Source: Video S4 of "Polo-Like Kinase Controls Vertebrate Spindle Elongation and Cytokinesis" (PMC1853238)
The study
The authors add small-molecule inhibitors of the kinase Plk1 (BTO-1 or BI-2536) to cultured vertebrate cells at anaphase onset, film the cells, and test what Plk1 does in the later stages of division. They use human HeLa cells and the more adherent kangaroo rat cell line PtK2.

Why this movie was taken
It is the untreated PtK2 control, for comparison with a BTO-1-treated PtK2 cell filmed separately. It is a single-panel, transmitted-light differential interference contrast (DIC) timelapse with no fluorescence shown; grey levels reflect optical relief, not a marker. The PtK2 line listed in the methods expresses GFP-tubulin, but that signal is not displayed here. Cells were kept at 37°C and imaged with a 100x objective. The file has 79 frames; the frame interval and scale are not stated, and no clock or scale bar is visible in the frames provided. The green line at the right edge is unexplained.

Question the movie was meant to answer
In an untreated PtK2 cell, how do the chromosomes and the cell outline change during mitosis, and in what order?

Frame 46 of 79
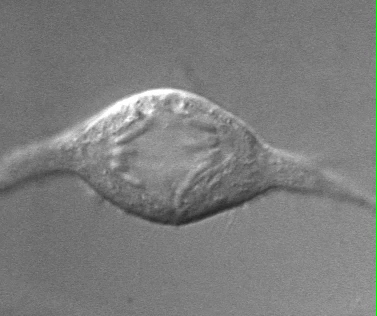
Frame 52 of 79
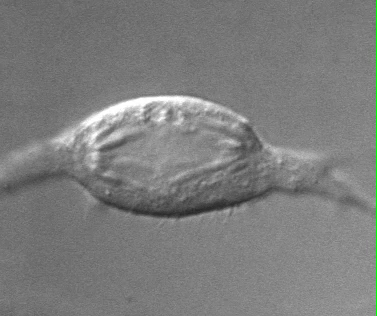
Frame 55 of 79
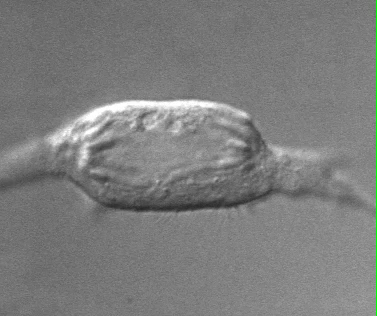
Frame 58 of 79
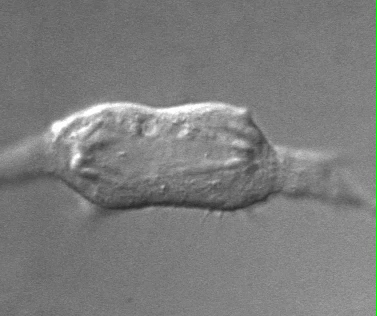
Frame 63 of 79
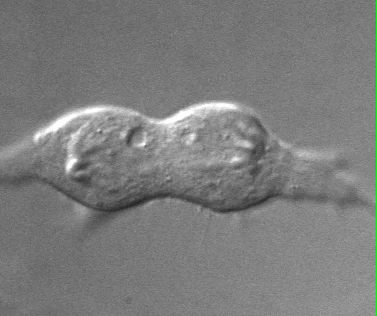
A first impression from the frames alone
One trailing arm seems to lengthen while its tip stays near the equatorial cortex, then shortens after release. Frames 43-50 show the arm's tip staying near the lower equatorial margin while its chromatid set moves poleward. By frames 52-54 the arm and its hooked tip form a line that looks very roughly twice as long as the part seen at frame 43. From frames 56-61 it fades and shortens. Drag on a free arm should straighten it but would not readily double its length. Inference: the tip may be held by the cortex, entangled chromatin or a tether, with the arm stretched and then released. Elastic tethers linking separating anaphase arms are known in other animal cells, including PtK. The notes describe the arm but not its apparent stretch and recovery. Unfolding, tilt into focus, or an organelle boundary continuing the line could mimic this.

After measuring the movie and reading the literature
Trailing chromosome arm's apparent doubling is not established
In one dividing kangaroo-rat cell a long chromosome arm really does trail with its tip near the cell edge, but its apparent doubling is not borne out: much of the late extra length is a faint added line of unknown identity, and only a small stretch remains possible.

The tests that would settle this could not be run: there is no DNA label, depth series, laser cut or second untreated cell. Everything below concerns one arm in one cell.

The arm is real. One long chromatid arm of the right-hand set trails toward the lower equatorial margin. From frame 42 to 50 its tip stays 14-22 px from the margin while the set moves poleward; by frame 52 the gap is 35 px.

Doubling is not seen. The traced line runs 65-71 px in frames 42-45, 85-87 at 47-49, 78-80 at 50-52, 97-107 at 53-56, and 63 by 60, about 1.5 times at most. There are two separate episodes. The first, a rise while the tip is near the margin and a 10% fall as it leaves, is the order that a small elastic tether would give. It could equally be focus or an uncertain base: the base is drawn through an unresolved cluster, and an ordinary arm on the other set also rises and falls. The second is a 19 px jump in one frame, after the tip has left the margin, without a focus change.

Video S6, the same cell with GFP-tubulin, bears on the second episode. The arm is a strip poor in microtubules in 7 of 7 frames from 48 to 54, though frame 52 fails under a second null. The added end lacks that mark in both usable frames, 53 and 54, with one borderline stretch. Its ridge is weak except at frame 54. So much of the late gain is probably not chromatid.

Evidence against this reading: the added line is absent before frame 52, so it arrives with the arm; tubulin is not clearly raised along it, so I cannot call it a microtubule bundle; the shadow also missed the last 15 px of the true tip in frames 43-44; and the arm's dark edge lengthens slightly, from 72-80 to 84-88 px. A stretch of up to about 25% remains possible.

Cortical holding is seen only as nearness. The margin corner by the tip has counterparts since metaphase and points outward. In the one other PtK2 cell, drug-treated, an arm reaches toward the margin and disappears from view with no visible stretch.

Figure S1A prints this arm without comment, and the paper's passages read do not discuss it. Tethers with about 10% arm stretch are already described, with PtK among the cells cited. What is left as new is an untested tip-to-cortex link, so the score is low.

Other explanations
1. Modest real stretch, up to about 25%, with partial recoil, about 25%. For: the trace rises 70 to 87 px while the tip is near the margin and falls to 78 px as it leaves, the order a tether predicts; the distal part in f47-49 is microtubule-poor, so chromatin-like. Against: the early base is drawn through an unresolved cluster; pole-to-tip path rises only from 100 to 107 px (this does not by itself exclude stretch, since the base also nears the pole); a control arm changes similarly; the longest trace comes after the tip has left the margin.
2. Tilt into focus or unfolding alone, about 12%. For: control arm; projected length is a lower limit. Against: one-frame step, no focus change.
3. True 1.5-2x stretch, about 3%.
Cortical holding (separate question, unproven): the margin corner lies within 2 px of the tip in x at f47-49 (x 177-178 against 178), but corners of 16-26 degrees occur from metaphase onward, and it points outward, opposite to an inward pull.
Frame splice or repeat: frame differences are smooth.

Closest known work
Nearest opened: PMC7405647 (passages). It reviews elastic tethers between separating anaphase telomeres in animal cells, PtK included, with arms contracting about 10% when tethers are cut, and says tethers cannot be identified by DIC. Same: tension on trailing arms, and a size compatible with our rival 1. Differs: shown by laser cutting, telomere to telomere, not cortex. Left as new: only an unproven holding of one tip near the cortex.
PMC2938479 (opened, passages): budding-yeast chromatid regions stretch and recoil in anaphase. Differs: yeast, labelled loci.
PMC5569077 (opened, passages): Drosophila neuroblasts clear trailing chromatids by cell elongation. Differs: cell-shape response, not single-arm length in the passages read.
PMC10435969, PMC8218814, PMC13340505 (search abstracts only): crane-fly tethers. PMC2928297 (abstract only): laser damage to PtK2 anaphase chromosome tips inhibits cytokinesis.

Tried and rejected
My first report said the trace did the reverse of a tether. That was wrong: it rises while the tip is near the margin and falls about 10% on leaving, so rival 1 was raised from 15% to 25%. A standing line waiting at the hook site was tested and rejected. A bright microtubule bundle along the hook was tested and not found. The automated trailing-arm length of a check was discarded because it probably follows the cell margin; it was replaced by a check. Focus change at f53 and the margin corner as proof of pull were rejected. The tubulin-shadow positive control on the upper-left arm works in f50-54 but little or not in f45-48.

